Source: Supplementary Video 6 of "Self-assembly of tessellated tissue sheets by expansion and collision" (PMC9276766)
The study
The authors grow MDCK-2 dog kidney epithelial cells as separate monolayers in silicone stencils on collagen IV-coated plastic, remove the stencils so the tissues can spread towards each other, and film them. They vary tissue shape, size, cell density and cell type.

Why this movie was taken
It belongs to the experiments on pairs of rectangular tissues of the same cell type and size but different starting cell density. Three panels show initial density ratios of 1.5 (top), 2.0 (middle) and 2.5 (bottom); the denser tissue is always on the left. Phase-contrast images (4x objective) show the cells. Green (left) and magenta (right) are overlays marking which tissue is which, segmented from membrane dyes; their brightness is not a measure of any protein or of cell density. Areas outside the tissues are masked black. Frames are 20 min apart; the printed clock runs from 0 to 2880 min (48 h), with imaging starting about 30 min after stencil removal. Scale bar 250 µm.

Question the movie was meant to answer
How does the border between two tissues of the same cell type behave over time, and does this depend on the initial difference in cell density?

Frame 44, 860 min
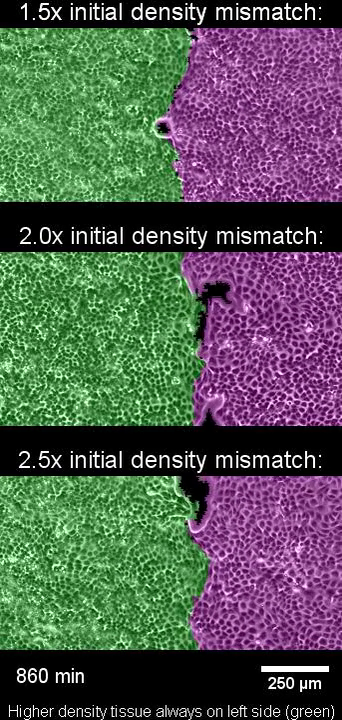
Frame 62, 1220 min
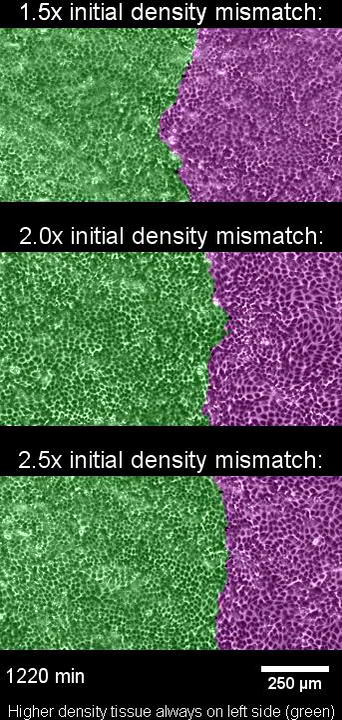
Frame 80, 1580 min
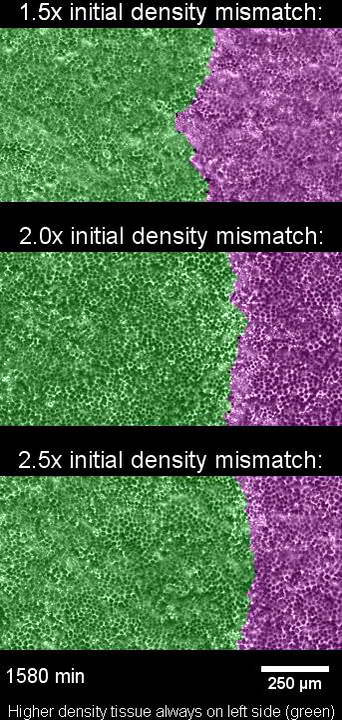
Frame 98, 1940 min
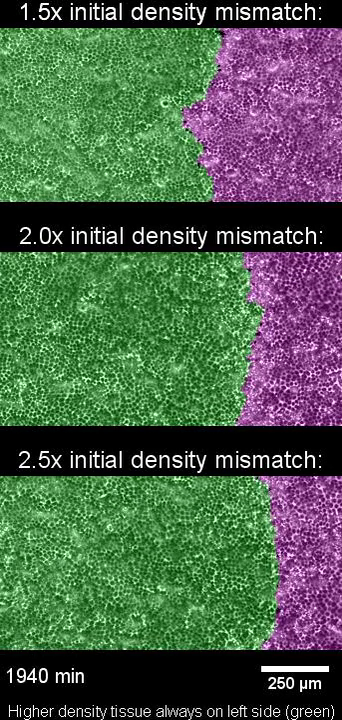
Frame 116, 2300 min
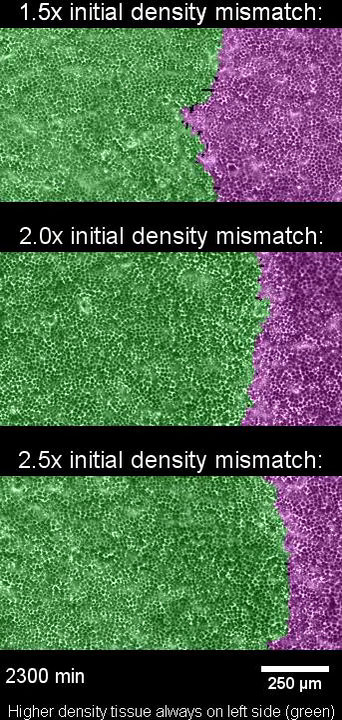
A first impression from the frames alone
The 2.5 border moves at constant speed for about 18 h, then stops within a few hours. Seen: the border advances about 90, 93 and 93 µm in three successive 6 h windows (860-1940 min), about 15 µm/h each time. It slows by about 2060 min and barely moves after about 2180 min, apart from later creep of 3-4 µm/h. The visible packing difference disappears by about 1580 min without a matching slowdown. Inference: a density or pressure difference that simply relaxes should give steadily decaying speed. A plateau followed by a steep fall looks more like a speed-limited sheet (active traction, or a partner leaving at its own crawling speed) that is later switched off by jamming, adhesion or loss of free space at the partner's outer edge. One pair only.

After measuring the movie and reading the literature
Steady border drift that stops within hours
When a crowded sheet of kidney cells meets a sparser one, their border can drift at a fairly steady speed for most of a day and then nearly stop within a few hours, while tissue on the crowded side comes to rest first and tissue on the sparser side last.

What could not be tested comes first: this movie crops the tissues, so neither the sheet-wide density gradient nor the cause of the stop can be measured here, and there is one 2.5 pair.

The observation holds. The border advanced 93, 94 and 95 µm in three six-hour windows and then slowed sharply near 34 h to a creep of about 2-3 µm/h. A line with one kink fits much better (RMS 2.3 µm) than an exponential (11.9) or square root (18.1). Speed still wanders between 12 and 18 µm/h. Cell-texture motion, which ignores the colour mask, agrees. The local packing step was gone about 10 h before the stop.

How general is it? Slowing to creep occurs in 6 of 6 untreated mismatched panels, but the straight-then-kink shape is best in only 2 of 6; the other 4 are sigmoid. The strong 'constant speed' claim therefore belongs to the 2.5 pair, not to collisions in general.

The first reader suggested jamming, adhesion or loss of free space. Free-space loss is unlikely, because outer edges keep advancing in the paper's averaged maps and in the equal-pair whole-tissue movie. What I see is an order of stopping: the denser or wider side rests before the other in 6 of 6 panels and 19 of 19 bands, strictly left-middle-right in 15 of 19. The equal control shows no such order and rests in the middle first; Video 2 shows a quiet zone widening around its border. In the 2.5 pair the slowing is not uniform across the field. Against this, the width pair shows no clean sweep, Video 7 depends on threshold, the blebbistatin pair lacks the order, and a signed version of my measure gave a false positive in the control. That crowding makes the tissue rest is inference, backed by work on single MDCK tissues.

The reader's argument disfavours a local difference that fades smoothly in this pair, but does not refute the authors' gradient model.

This is not new. The paper states that motion is sustained for 15-20 h before stopping, plots replicates with near-straight advance and a bend, and maps the widening quiet region. What remains is the per-pair timing of rest on either side of the border, a modest addition. Whole-tissue density and velocity maps per replicate, and a block of division, would test the cause.

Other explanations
(1) A smoothly fading difference local to the border: about 15%. Exponential and square-root fits fail in the 2.5 pair and motion outlasts the local packing step; but 4 of 6 panels are sigmoid, with a gradual stop. The paper's model is not refuted: a sheet-wide density gradient may persist and is not measurable here. Fig. 2h has r = -0.47 and fast points near zero gradient. (2) Loss of free space at the partner's outer edge: under 5%. Fig. 2e mismatch averages show edges advancing to 48 h; in Video 2 the right edge gains 7-12.5 px per 3 h, about 25-45 µm/h, to the end. (3) Culture-wide clock event: about 8%. Kinks in density pairs range from about 28 to 35 h, but the right margins of several panels do stop near 34-36 h. Interior stops while edges move argue against it. (4) Adhesion maturing or traction loss without crowding: about 10%; blebbistatin reduces motion but cannot separate these. (5) Mask, drift or dye artefact: about 1%.

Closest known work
Nearest is PMC9276766 (source, opened): same plateau, stop, creep, and averaged velocity maps with a widening quiet region; left as new is only the per-pair timing of arrest on the two sides of the border. PMC7498264 (opened in passages): core of large single MDCK tissues becomes dense and almost quiescent while edge speed stays high; no collision border. PMC5990758 (opened in passages): MDCK speed falls with density, vanishing near 5x10^-3 cells/µm²; proliferation leads to jamming; no border. PMC7757824 (abstract only): simulated collision of two different monolayers. Searches in checks found no separate report of homotypic border arrest; open-access only.

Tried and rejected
Exponential, exponential+creep and square-root curves for the 2.5 pair. Free-space loss. Mask artefact. Brightness jumps. Signed-velocity arrest order: replaced by unsigned speed because it gave a false order in the equal control. Critical cell area: test too weak. First script failed on an import and was rerun.

